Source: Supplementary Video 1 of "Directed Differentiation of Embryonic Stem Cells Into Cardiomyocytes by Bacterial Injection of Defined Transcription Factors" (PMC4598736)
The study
The authors use a weakened Pseudomonas aeruginosa strain to inject three heart transcription factors (Gata4, Mef2c and Tbx5, "GMT") as proteins into mouse embryonic stem cells, and test how this affects their differentiation in embryoid bodies.

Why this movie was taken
It is the untreated comparison, an embryoid body left to differentiate spontaneously, without GMT, filmed live on day 12. The mouse ES line (CGR8, αMHC-GFP) carries GFP driven by the α-cardiac myosin heavy chain promoter, so green marks cells in which this cardiomyocyte promoter is active; other cells are not labelled. Single panel, fluorescence, inverted microscope. Scale bar 200 µm. The frame interval and real duration of this movie are not stated, and no clock is printed.

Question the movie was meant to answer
What do the GFP-positive cell clusters in an untreated day-12 embryoid body look like, and do they show any movement?

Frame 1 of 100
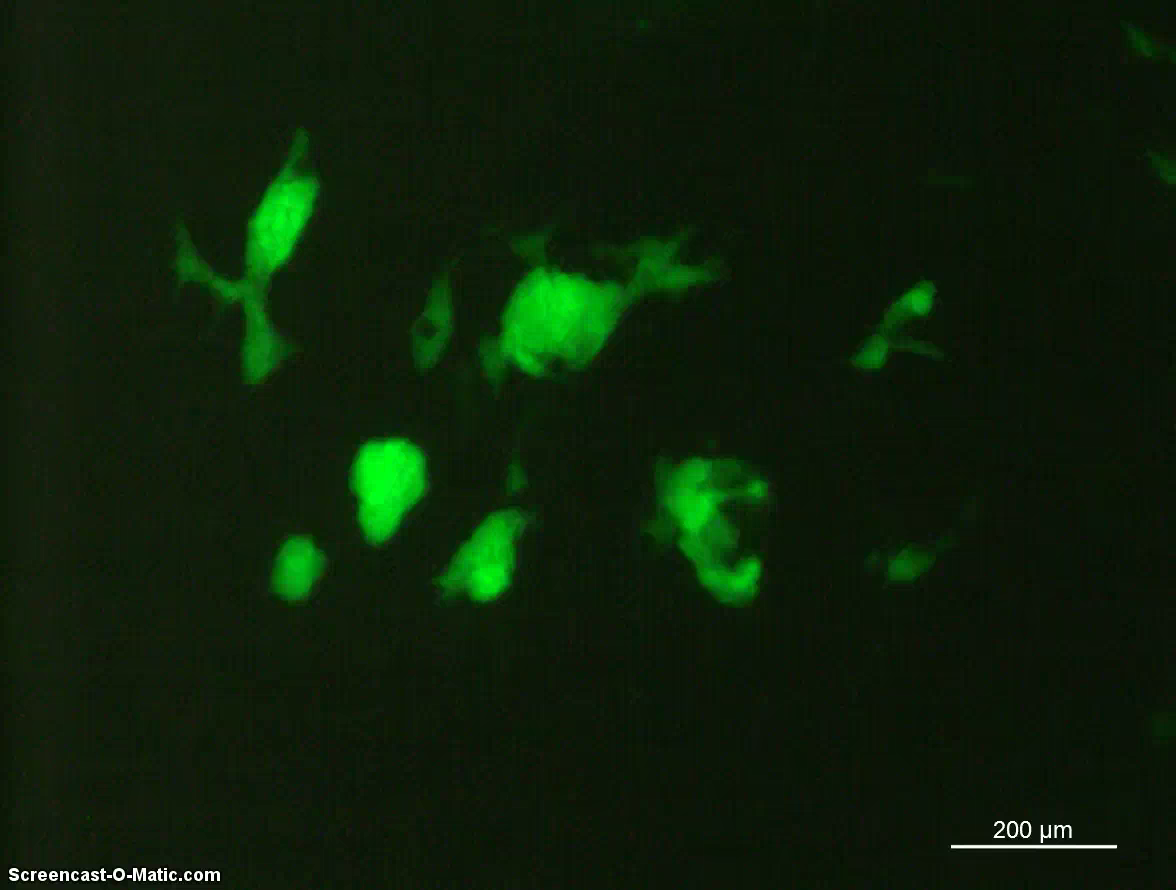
In this embryoid body, some of the mouse ES cells have taken the cardiac route without added GMT, switching on the α-myosin heavy chain promoter and filling with GFP. The signal reports promoter activity, not contraction. The dark surroundings probably hold many unlabelled cells of other lineages, which this channel cannot show.

In ES-derived cardiomyocytes generally, spontaneous membrane depolarisation and calcium release drive sarcomere shortening, and gap junctions spread the excitation so that joined cells beat together. The movie asks whether these untreated day-12 clusters move, as a baseline for GMT delivery.

At this moment the cardiac cells form about ten separate islands rather than one continuous sheet. Some are compact masses, the largest roughly 140 µm across, and their strong signal probably reflects stacked cells as well as promoter activity. Others are dimmer, flattened and spindle-shaped or branched, extending processes from the large cluster and linking parts of the forked group beside it. Such arms could be attachments to the substrate or mechanical and electrical bridges, but no junctions are labelled. The patchiness fits spontaneous differentiation, in which local signals commit only some cells. A single frame cannot show whether any island beats, or whether neighbours share a rhythm.

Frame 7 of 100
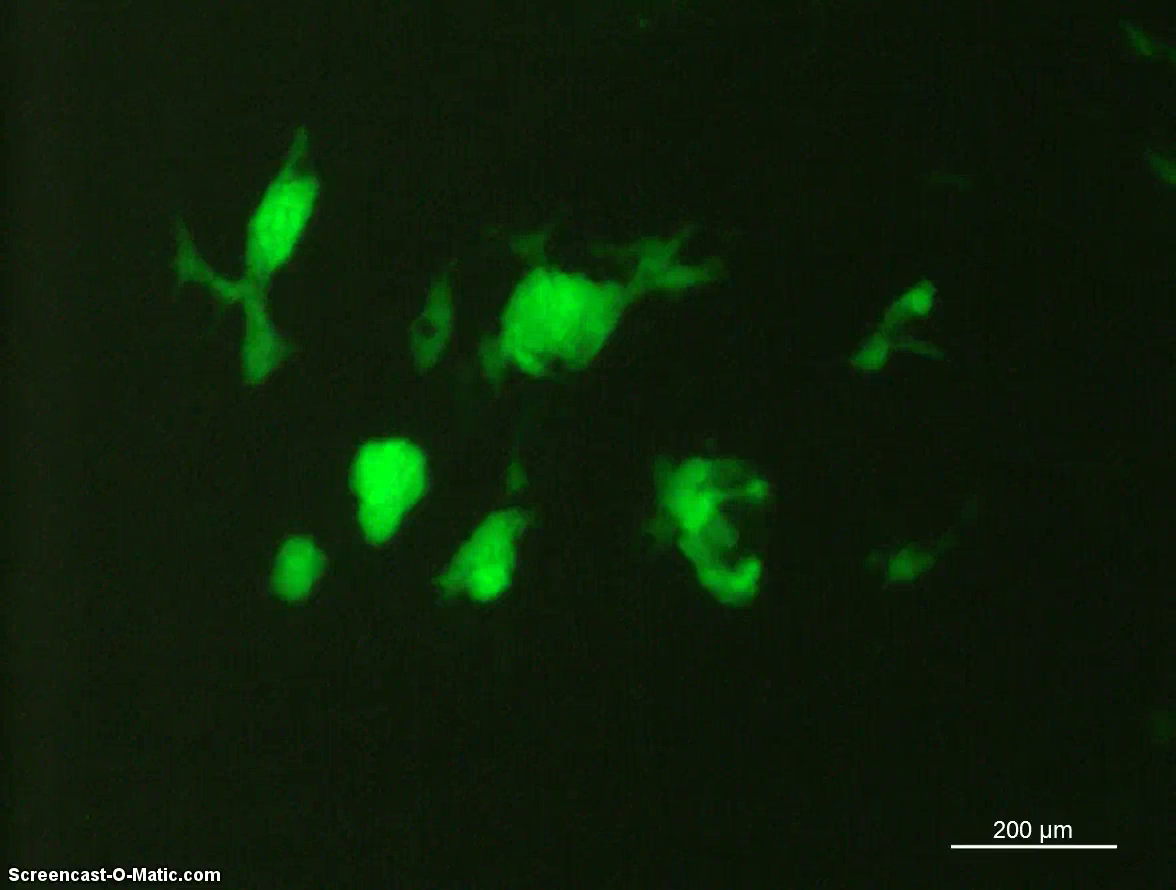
The cardiac islands are mechanically quiet over this stretch. No compact mass visibly shortens or bulges, and the thin arms beside the large cluster and in the forked group keep their length and attachments, with no tug from either end. A contraction strong enough to deform an island would be expected to pull on these arms, so none is evident here.

The cells could be resting between spontaneous beats, or they may have switched on the αMHC promoter without yet having sarcomeres or pacemaking strong enough to move them. Unlabelled neighbours or the substrate could also be holding them still. Because the frame interval is unknown, these few frames cannot separate those possibilities, and a very brief twitch could fall between them.

The GFP level also holds steady, as expected for a stable reporter that builds up and decays over hours, so it says nothing about calcium or electrical activity.

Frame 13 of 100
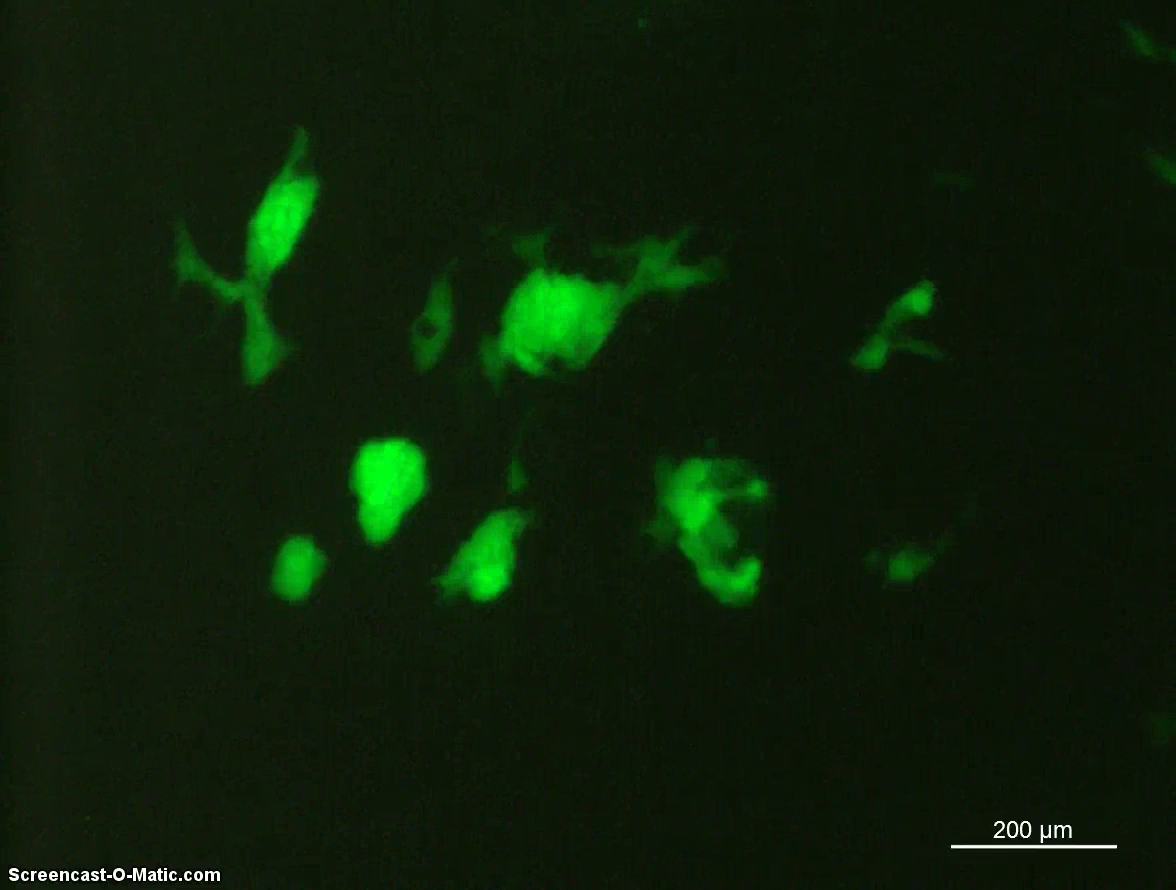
The large cardiac cluster contracts in this frame, the first movement in the record. Between frames 12 and 13 its upper margin draws in by about 3 µm and its margin on the branched-arm side by about 1.5 µm, so its area falls by roughly 2.5%. Most of the mass slides toward the spindle-shaped cell, and the side facing that cell bulges out by under 1 µm, which suggests that this side is anchored or softer.

The force reaches only a short way. The root of the branched arm is pulled toward the cluster, while the arm tips keep their places, as stretched cells held at their far ends would. The forked group, the compact masses and the hook-shaped cluster stay still, so neither stage movement nor refocusing explains the change.

So abrupt a shortening after a quiet stretch is what a beat would produce, and it implies that some of these αMHC-positive cells have working sarcomeres. A return is needed to call it a full beat. The reporter itself shows neither calcium nor voltage, so whether pacemaker cells inside the cluster or an unlabelled connection set it off is unknown.

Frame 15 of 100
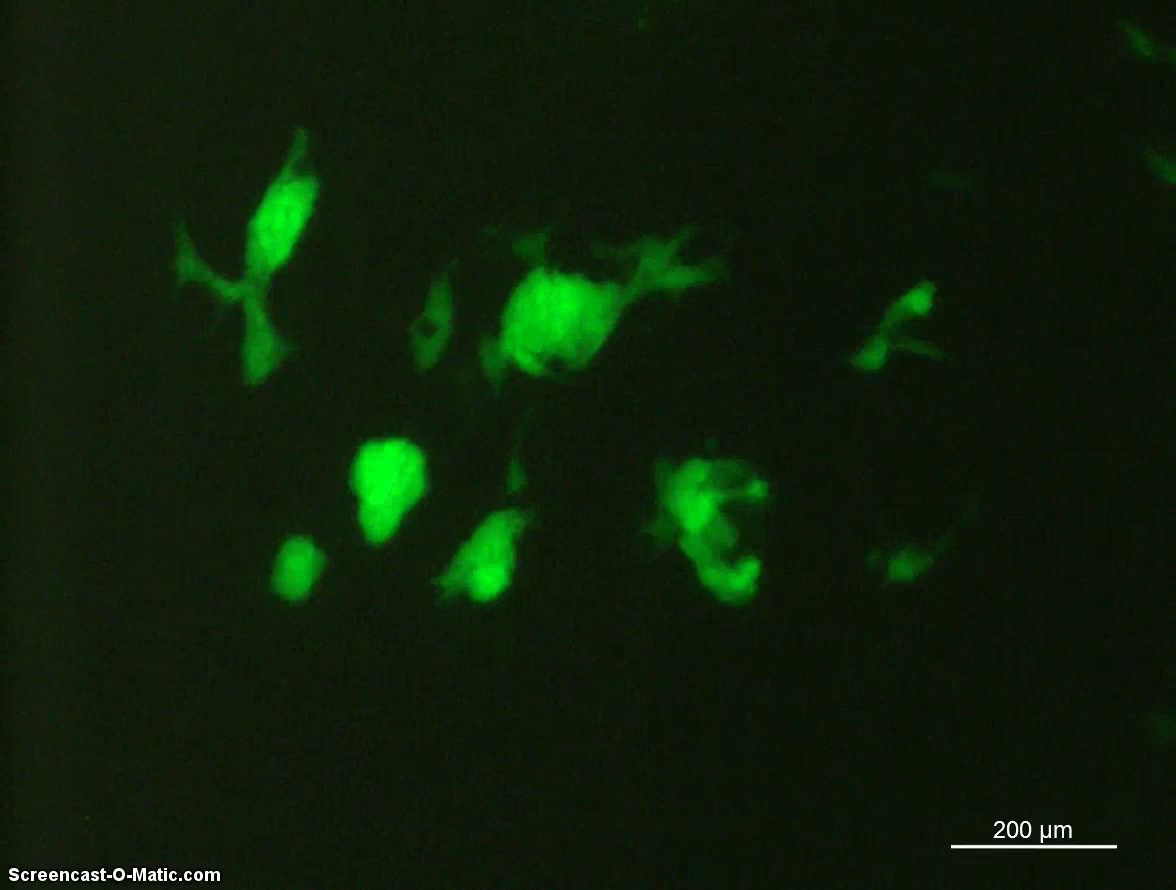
The hook-shaped cluster now contracts while the large cluster begins to relax. At frame 15 the lower edge of the hook moves inward by about 1.5 µm and the inner rim of its tip by about 1 µm, so the curved band of cells draws its lower end toward the rest of the cluster. The large cluster is still shortened at frame 14, and at frame 15 its upper margin recovers more than half of its inward shift.

The hook therefore starts about two frames after the large cluster. The lag could be a signal conducted between them by unlabelled cells, or two separate pacemakers that happen to fire close together. Cardiac fibroblasts have carried excitation between strands of neonatal rat cardiomyocytes over up to 300 µm (PMC10538996), so the GFP-free gap between these islands doesn't rule out conduction. One pair of contractions cannot separate the two.

The compact masses and the forked group don't join in, so the beat is not shared by all αMHC-positive islands.

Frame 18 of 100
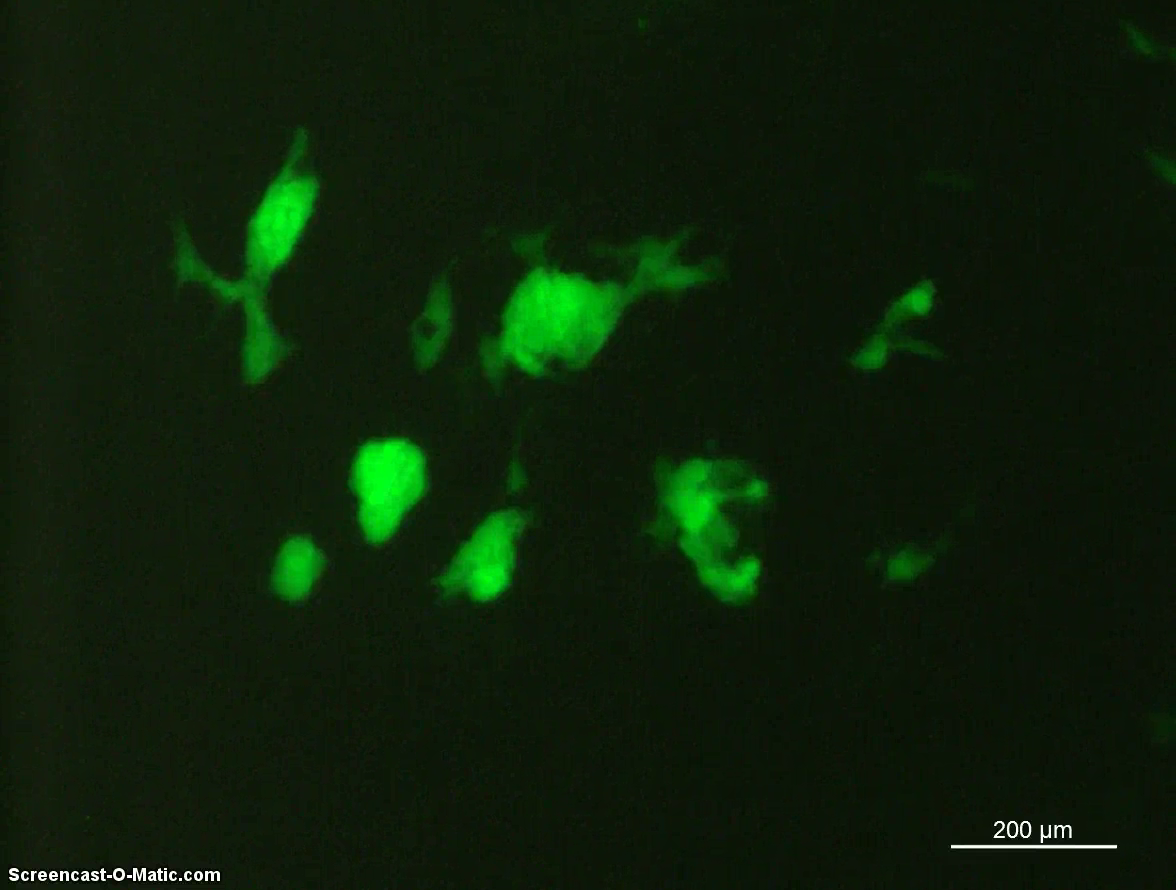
The large cardiac cluster completes its relaxation, so its contraction was a full beat. By frame 18 its upper margin and the root of its branched arm are back near where they began, after about five frames of shortening. The recovery ran in two steps, a large one at frame 15 and the rest here, as sarcomeres released their force and the stretched surroundings drew the mass back out.

The hook-shaped cluster stays shortened through frame 18, so its beat outlasts that of the large cluster and the two are out of step. That argues against one rigid pull acting on both, because such a pull would move and release them together. A conducted signal with a delay, or two separate pacemakers, fits better.

The forked group, the compact masses and the spindle-shaped cell hold their positions. They may be electrically unconnected, not yet able to make enough force, or too firmly held to move. The αMHC-GFP signal in them is no guide to which.

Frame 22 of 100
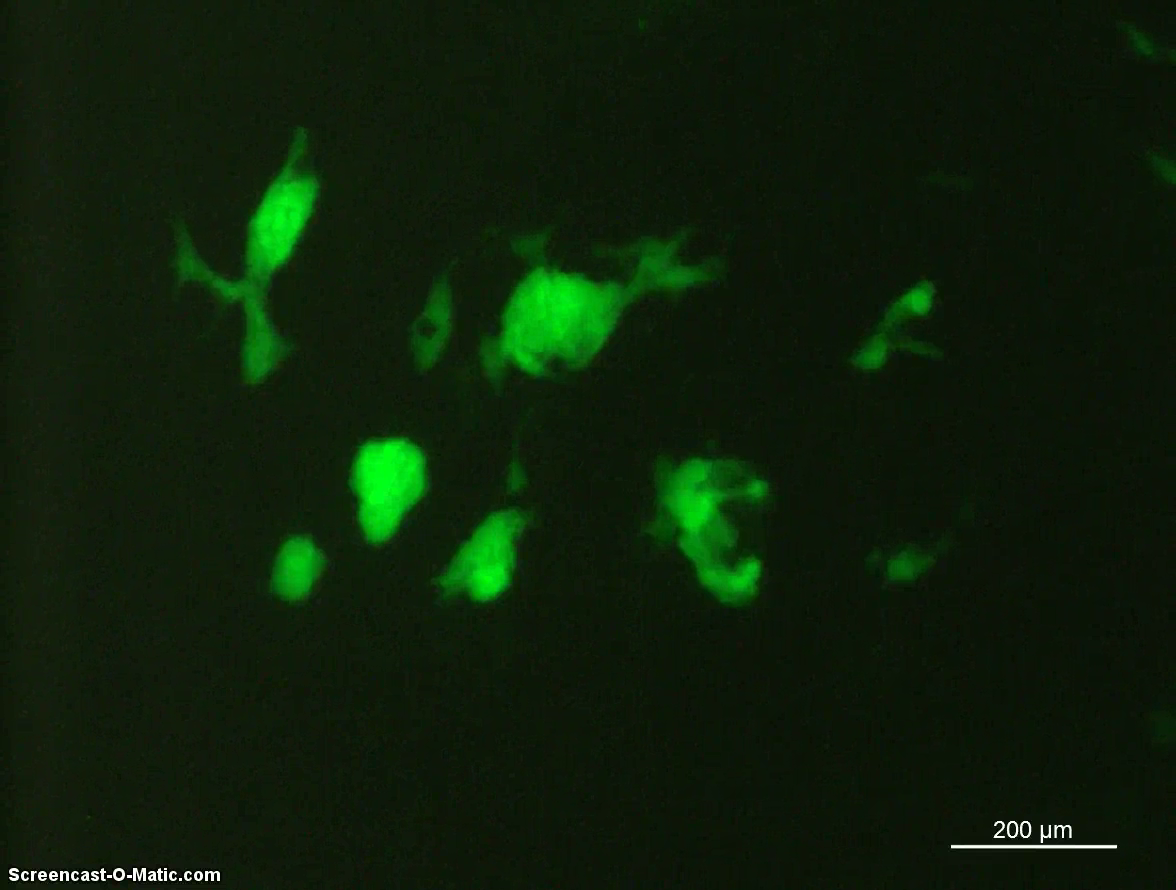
The hook-shaped cluster relaxes at frame 19, completing its own beat, and every island is then quiet to frame 22. Its lower edge moves back out and the GFP-poor space inside the curve regains its size. That return shows that the shortening was reversible, as in a cardiomyocyte twitch, and was not a lasting change of shape such as cell crawling.

The large cluster and its branched arms hold their resting outline, and neither island beats again here. Two αMHC-positive islands in this untreated embryoid body have therefore each produced visible force once, a few frames apart. Whether they keep a rhythm cannot be judged until they beat again.

The GFP-poor space may hold unlabelled cells that resist the hook and help spring it back open, but nothing labels them.

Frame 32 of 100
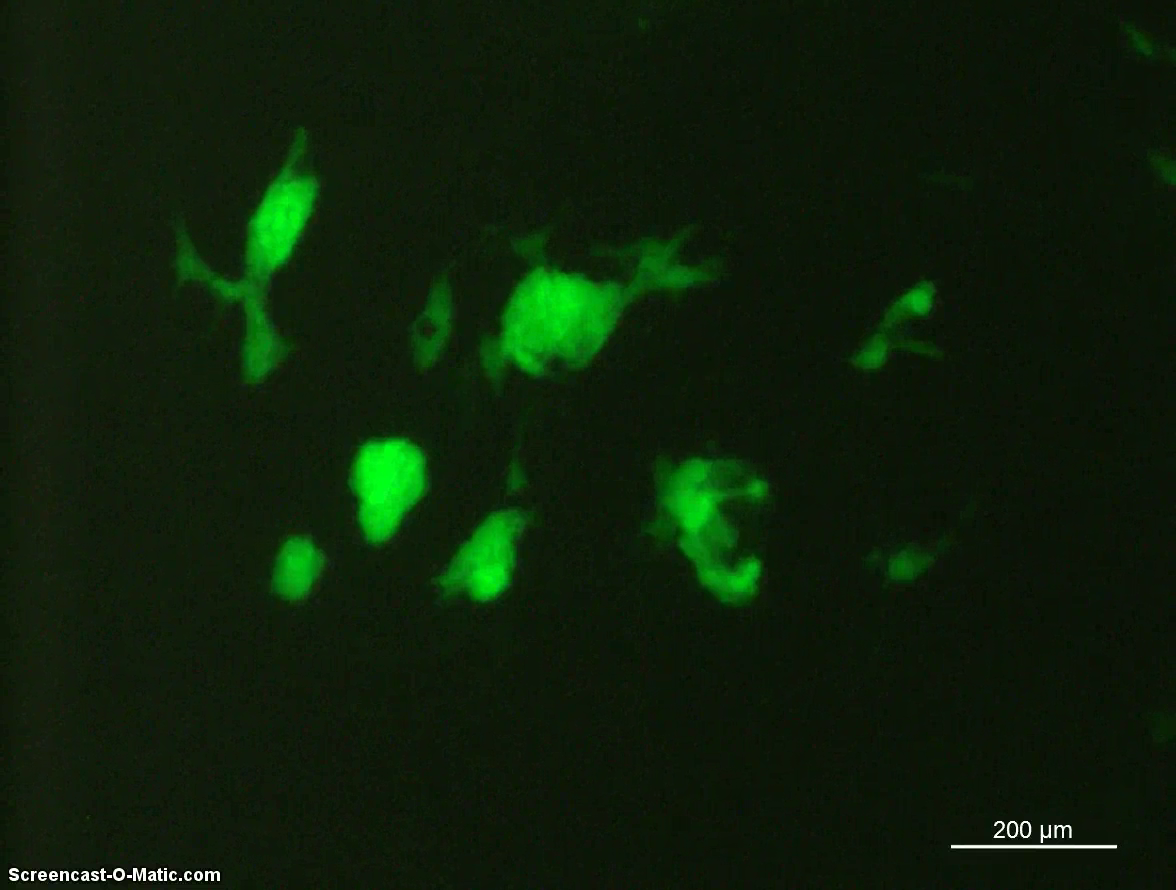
The central cardiac islands rest between beats, while the lower of two dim cells at the field's edge, beyond the small branched group, shows a probable pull. From about frame 25 its inner tip withdraws toward the edge, by roughly 5 µm at frames 28–29, and at frame 30 it springs back. Out-and-back movement within a few frames is too abrupt for drift, and the upper edge cell makes no matching move. The cell could be shortening itself, or be dragged by contracting cells beyond the view; it is faint, so its size of movement is approximate.

This happens more than ten frames after the large cluster's beat, so the edge cell was probably not following that beat.

The forked group remains still: its bright body and two dimmer arms meet at a narrow junction, which should shift if one arm shortened more than the others. It and its three tips keep their places, so these cells either aren't beating or pull with steady, balanced tension.

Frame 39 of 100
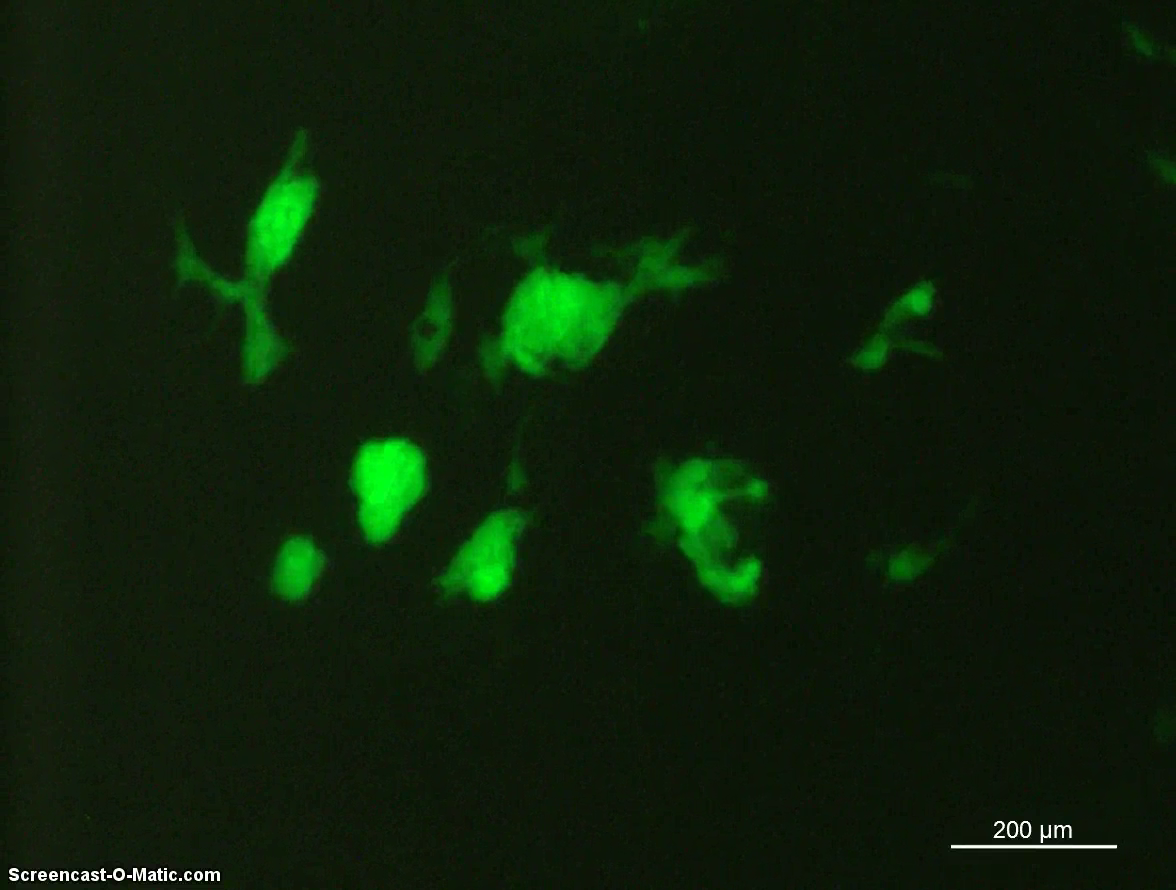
The cardiac islands are all at rest, a pause after the beats of the large and hook-shaped clusters. Neither cluster shortens again here, and the edge cell keeps its inner tip in place. The pause has already lasted about twenty frames, far longer than the few frames of shortening, so these cells spend most of their time relaxed. In cardiomyocytes generally that interval depends on how fast the membrane of the pacemaking cells drifts back to threshold, which this reporter doesn't show.

The lone spindle-shaped cell is also still. Its upper tip tapers into a very faint process that curves toward the small cell on top of the large cluster. With the cluster relaxed, no pull would be expected along it, so this stretch says nothing about whether the process is a mechanical link.

